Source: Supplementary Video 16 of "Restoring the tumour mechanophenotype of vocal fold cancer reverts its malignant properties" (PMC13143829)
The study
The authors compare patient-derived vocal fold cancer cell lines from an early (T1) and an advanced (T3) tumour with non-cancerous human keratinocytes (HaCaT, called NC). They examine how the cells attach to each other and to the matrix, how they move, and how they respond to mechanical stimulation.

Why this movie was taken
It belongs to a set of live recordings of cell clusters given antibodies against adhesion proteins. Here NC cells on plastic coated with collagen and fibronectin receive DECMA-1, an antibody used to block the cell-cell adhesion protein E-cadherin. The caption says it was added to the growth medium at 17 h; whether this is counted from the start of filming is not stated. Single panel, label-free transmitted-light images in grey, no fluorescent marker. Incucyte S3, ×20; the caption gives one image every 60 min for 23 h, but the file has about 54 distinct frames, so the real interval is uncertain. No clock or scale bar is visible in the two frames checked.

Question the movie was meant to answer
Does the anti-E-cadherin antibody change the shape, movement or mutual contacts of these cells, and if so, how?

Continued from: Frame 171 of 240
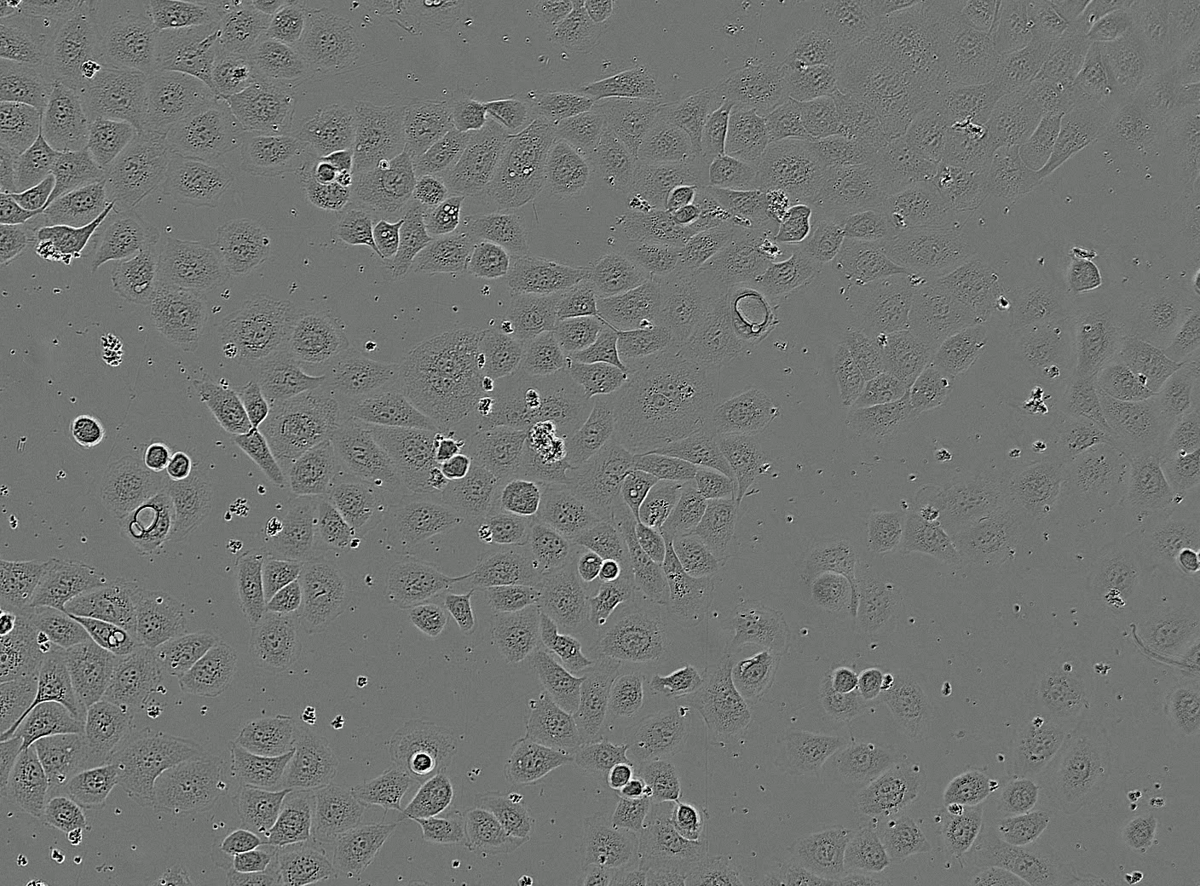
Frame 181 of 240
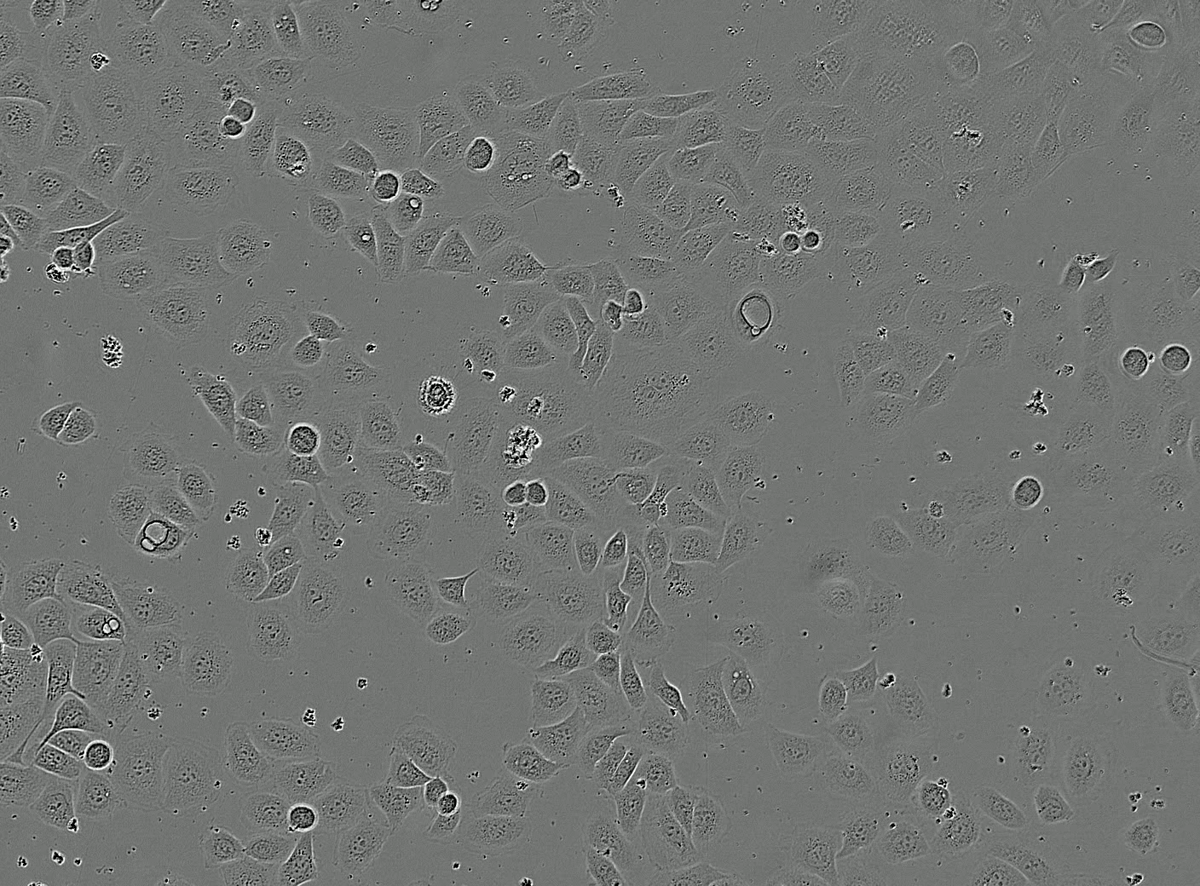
The keratinocytes re-form contacts that had narrowed, so the loosening looks partial and reversible. Left of the central cluster, the three cells joined at one point have broadened and regained sharp shared borders; I gave that peeling too much weight as possible blockade. Above the cluster, small cells again lie flank to flank. If DECMA-1 is present, remaining E-cadherin, desmosomes or both still suffice for contact, and some gaps elsewhere persist.

Division continues through several stages: a sphere in the cluster is now a doublet, one at the far left has become two adjoining cells, and the nearby pair has apparently flattened. At the cluster's left edge, two small touching cells replace a flat one, probably sisters. New spheres appear across the culture.

The large, flat granular cell in the cluster's left part has apparently contracted into a round body with a knobbly fringe, leaving matrix bare. Blebbing death is likely, though abnormal mitotic rounding remains possible.

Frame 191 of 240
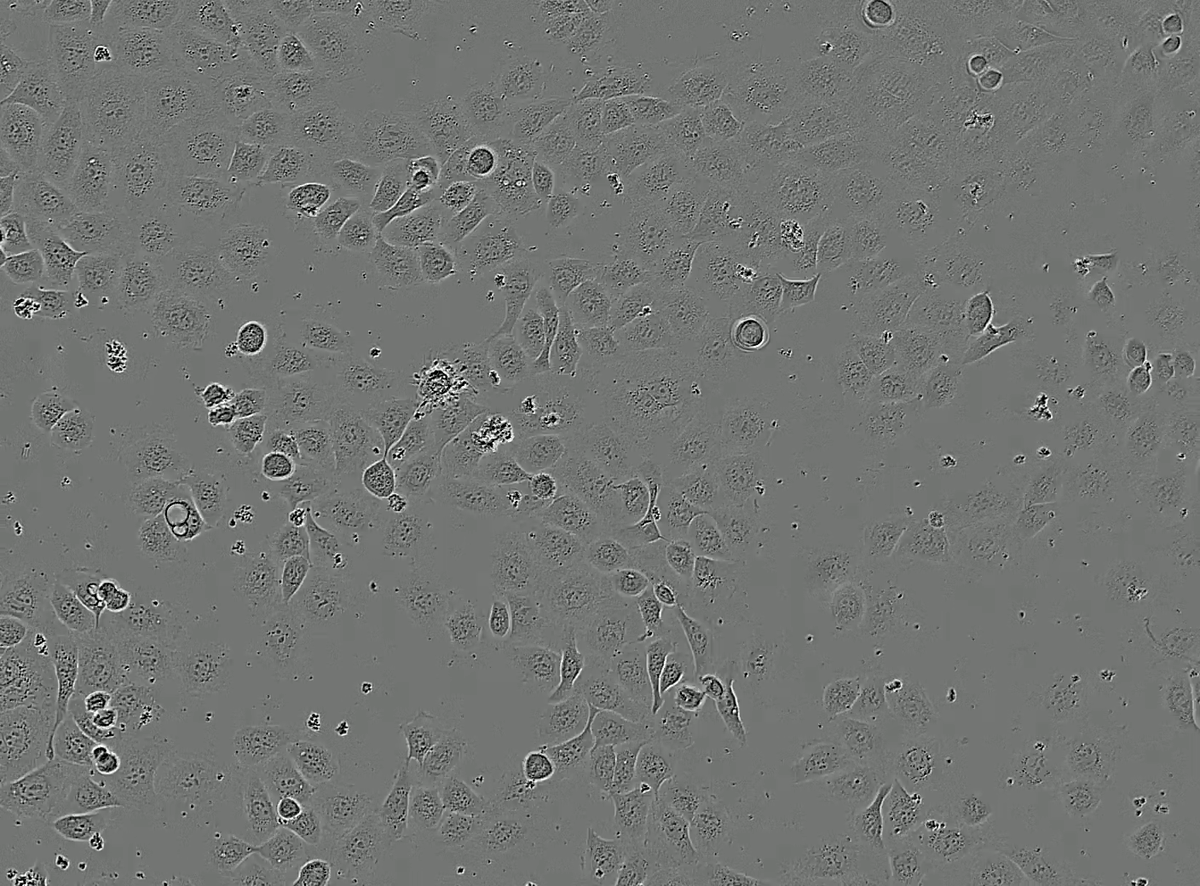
The keratinocytes keep dividing and rejoining their neighbours, while one cell probably dies. The cell that had contracted to a knobbly round body now has a wider, ragged fringe around a shrunken core and no paired daughters, which favours blebbing death over abnormal mitosis. A rounded cell below sends a long, thin strand up toward it: probably an adhesion stretched as the cell body contracted, though a retraction fibre would look similar.

Two spheres near the right edge are now two doublets. Left of the central cluster, the outermost of the three re-formed cells is replaced by a knobbly pair beside its two neighbours, probably blebbing daughters. A broad, flat cell nearby has rounded up, consistent with mitotic entry, while the knobbly pair above the cluster has flattened into adjoining cells.

If DECMA-1 is present, division and daughter spreading continue. Some lower-cluster cells are tapered, but they stay linked; there is still no scattering.

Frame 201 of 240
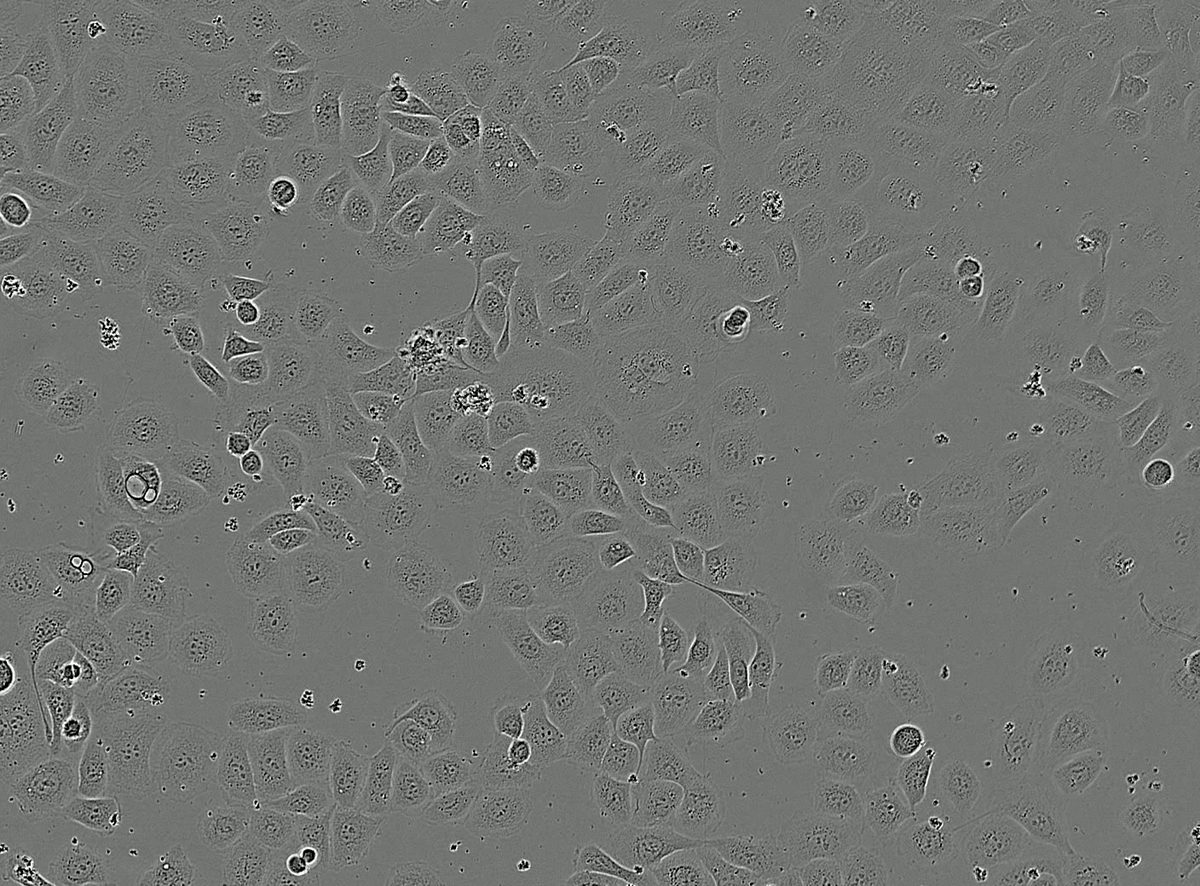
The keratinocytes carry another set of divisions through, and their daughters fit back in beside each other. Left of the central cluster, the knobbly pair has flattened into two tapered cells, so its blebbing was post-mitotic. Two nearby spheres are now doublets, one with a daughter spreading ahead of its sister. On the cluster's right flank, the cell with one large vacuole, which had rounded into a sphere, has become a dark, bilobed body, consistent with cytokinesis of a vacuolated cell. Fresh spheres at the right suggest further mitotic entry.

The rounded cell with the long strand is gone, replaced by small angular cells, so the strand was more likely a mitotic retraction fibre than a stretched adhesion.

The ragged, probably dying cell persists, but flat neighbours now draw into points toward it, perhaps closing the gap or pulling on remaining contacts.

Below, tapered cells line up flank to flank while one stretches a long arm along its neighbours. Borders look sharper across the culture, though focus may contribute. DECMA-1, probably present for some four hours, has not prevented re-formation of contacts or caused scattering.

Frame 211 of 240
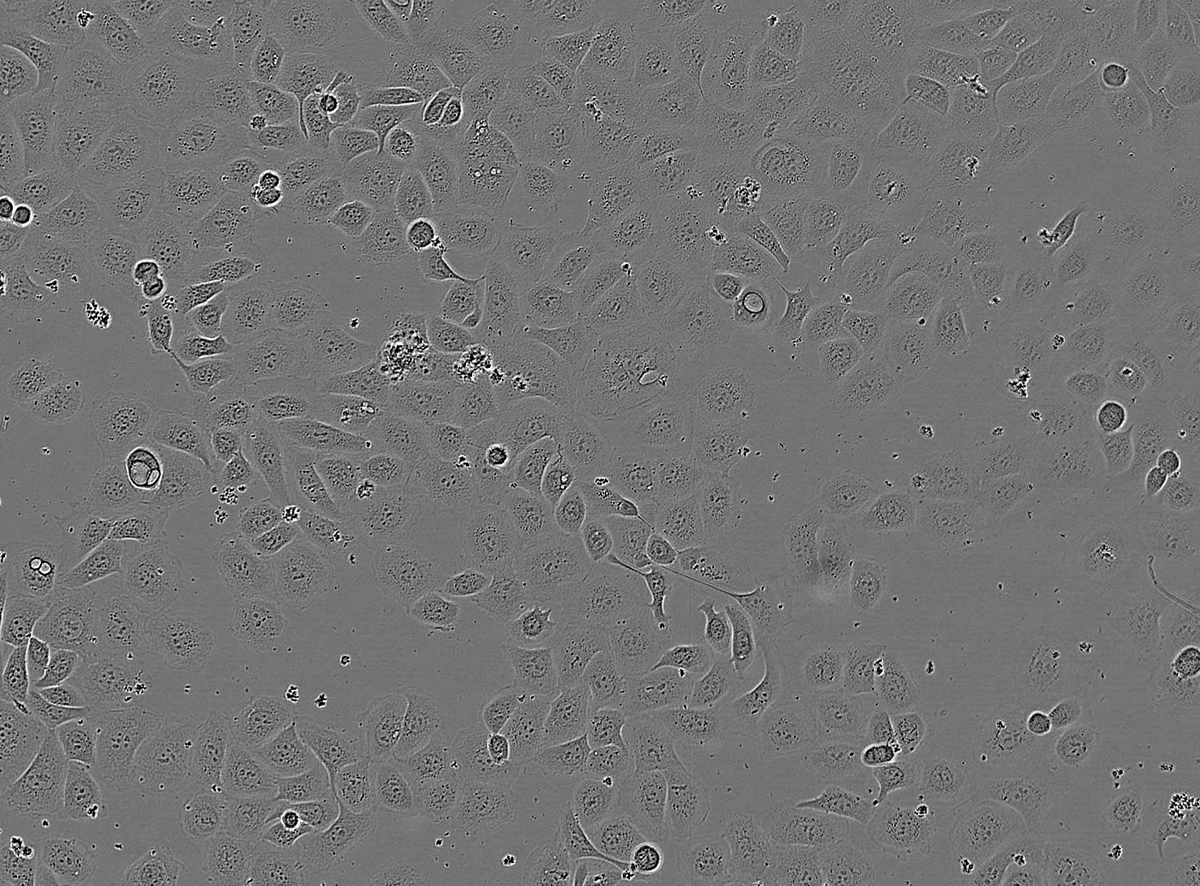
The keratinocytes complete several more divisions, while tension pulls some contacts apart locally. Spheres left of the central cluster, at the far left and at the lower right are now doublets, and the earlier doublets left of the cluster have flattened into small cells against their neighbours. Daughters still regain matrix grip and cell contact.

On the right flank, the bilobed vacuolated cell is now two touching cells: a small smooth one and a rounder one that holds the vacuole, smaller than before. This fits a completed division in which one daughter inherited most of the vacuole, so the vacuolated cell was alive and cycling. At the left, the other large-vacuole cell has rounded into a smooth body around its vacuoles, possibly entering mitosis too.

Below the cluster, the flank-to-flank tapered cells have separated in places, and the long arm has drawn out into a fine strand between distant cell bodies. Cells pulling apart while an adhesion holds would do this. Weakened E-cadherin could contribute, but loosening this local also fits ordinary rearrangement.

The probably dying cell is now a granular clump, consistent with fragmentation. The points drawn toward it from above have withdrawn and bare matrix remains, so they were not closing the gap. Culture-wide scattering remains absent.

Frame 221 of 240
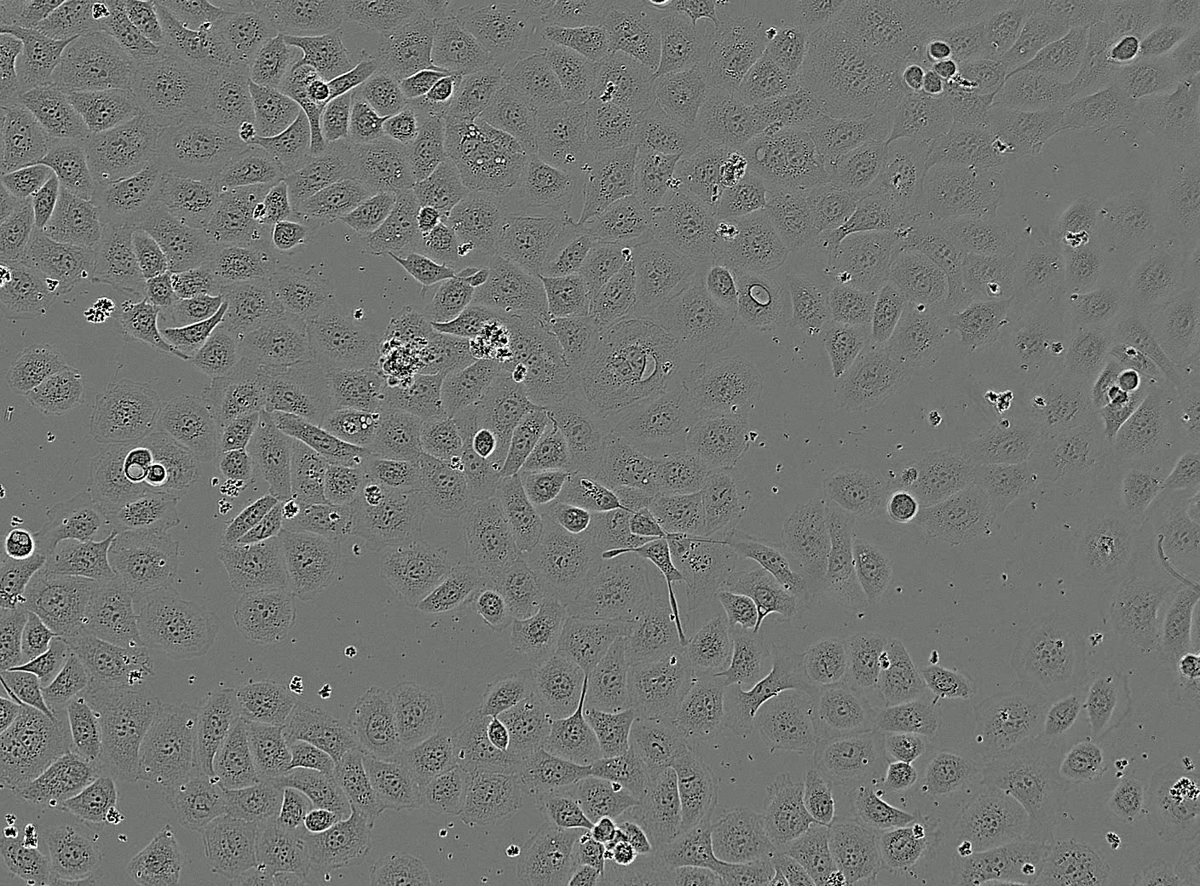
The keratinocytes keep regaining matrix grip and neighbour contact after division, while tension stretches some cells between their remaining attachments. Doublets at the far left, left of the central cluster and at the lower right have become small, flat cells against their neighbours. Beside the bare gap, a sphere gives way to a small knobbly pair, probably blebbing daughters. Fresh spheres suggest further mitotic entry.

Cells above the gap have broadened and partly narrowed it, so the earlier withdrawal there was not lasting loosening; the granular remains of the dying cell stay in place.

Below the cluster, one cell now pulls into three long arms, and a crescent-shaped cell at the left has a taut, concave edge. Local weakening of E-cadherin could contribute, but scattering remains absent.

On the right flank, the vacuole-bearing daughter and its small sister have both begun to flatten side by side. At the left, the rounded large-vacuole cell is now two refractile bodies pressed together, the larger keeping the big vacuole and the smaller holding a tiny one. This is most likely another vacuolated cell dividing unequally; fragmentation is less likely, because both bodies have smooth outlines.

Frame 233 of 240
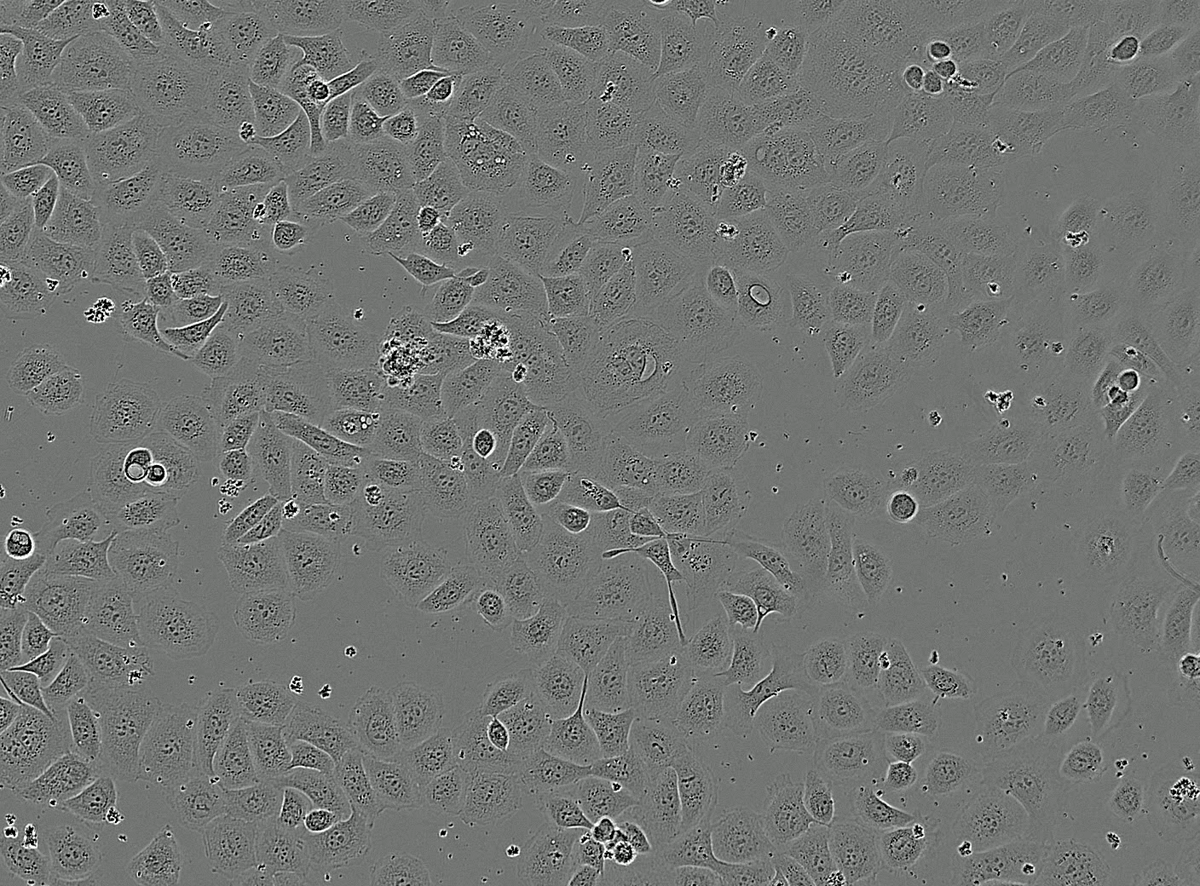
The keratinocytes show no detectable change: every cell, including the fragile three-armed cell, the vacuole-bearing bodies and the rounded spheres, keeps its exact outline. Live cells would at least ruffle or shift their granules, so this is the last recorded image held on screen, and it says nothing about whether movement or division has slowed.

The culture it holds is denser than at the start, with many flat cells still lying against their neighbours and bare matrix remaining between groups. DECMA-1 was most likely added just before the granular clumps appeared, about six hours earlier: contacts then loosened partly and locally and many re-formed, while division and daughter spreading continued. Incomplete blockade, desmosomes or both could explain that persistence. Without a control-antibody colony or an E-cadherin label, the movie alone cannot separate a weak antibody effect from ordinary junction turnover.

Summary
HaCaT keratinocytes grip the matrix through integrins and one another through cadherin junctions, whose links to actomyosin let contacts slip, tighten and re-form. The file holds 23 separate images, each shown for ten frames, which matches one image per hour for 23 h.

In frames 1–61, scattered cells and small islands crawled and swapped neighbours while mostly staying joined. Division became prominent by frame 81, and rounded cells were commonest around frames 121–141. Paired daughters, sometimes blebbing, flattened beside their neighbours within about an hour or two, building a cohesive, polygonal sheet by frame 151.

Between the 16th and 17th images (frames 151 and 161) clumps appeared, a loose fibre left its place, and borders opened in the central cluster. This agrees with the stated antibody addition at 17 h, so everything before it is baseline and only the last seven images show the treated culture. Many contacts had re-formed by frame 181 while division continued. By frame 221 the culture was much denser, with gaps, granular clumps and some stretched cells. The final hold, frames 221–240, is one image and reveals nothing about cell activity.

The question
The movie answers this partly. Just after the probable addition, cells became more convex and contacts opened locally (frame 161), some flanks narrowed to points (frame 171), and many contacts re-formed (frame 181). Later, a few cells drew out long arms (frames 211–221). Cells still moved, divided and rejoined neighbours, without scattering. So I see a modest, partly reversible loosening; speed was not measured.

The study's companion movies make an antibody cause more likely. T1 and T3 cultures given DECMA-1 gain the same clumps and open their borders at the same image; the T1 colony separates largely into single cells, further than these NC cells do. NC cells given integrin antibodies at that time show no clumps and draw into tighter islands, so adding medium does not by itself open contacts. Image contrast also rose in that movie, so sharper outlines alone are not evidence. Incomplete blockade or desmosomes could explain the persistence of NC contacts. I compared no untreated or control-antibody colony, so the size of the effect stays uncertain.

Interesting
1. Mitotic rounding was clustered before the antibody. An automated count found 4–6 rounded bodies per image in the first six images and 26–31 in frames 121–141, falling to 14 at frame 151; it counts each daughter and some debris, and is unreliable once the clumps appear. The NC integrin-antibody culture also peaked at frames 111–121. This could reflect partial synchrony after plating or division released by spreading. Confidence in the wave is high, in its cause low. A FUCCI cell-cycle reporter and several plating densities would test it.

2. Vacuole-bearing cells were alive and apparently cycling. The one on the cluster's right flank rounded up around its vacuole (frame 191), became bilobed (frame 201) and left two cells, one keeping a smaller vacuole (frame 211). Another at the left rounded (frame 211) and became a doublet with unequal vacuoles (frame 221). Confidence in division is moderate to high. Whether the vacuoles come from stress or from entosis, live-cell engulfment linked to E-cadherin in other cells (PMC7026421), is open. A histone marker, a lysosome marker and two-colour cell mixtures would separate these.

3. After the probable addition, a few cells below the cluster stretched into long arms between distant attachments (frames 211–221). Residual junctions or matrix adhesions may hold under tension. Confidence in the stretching is high, in an antibody cause low, since an arm also appeared in the star-shaped cell early on. Desmoplakin, E-cadherin and paxillin imaging, myosin inhibition and control IgG would test this.

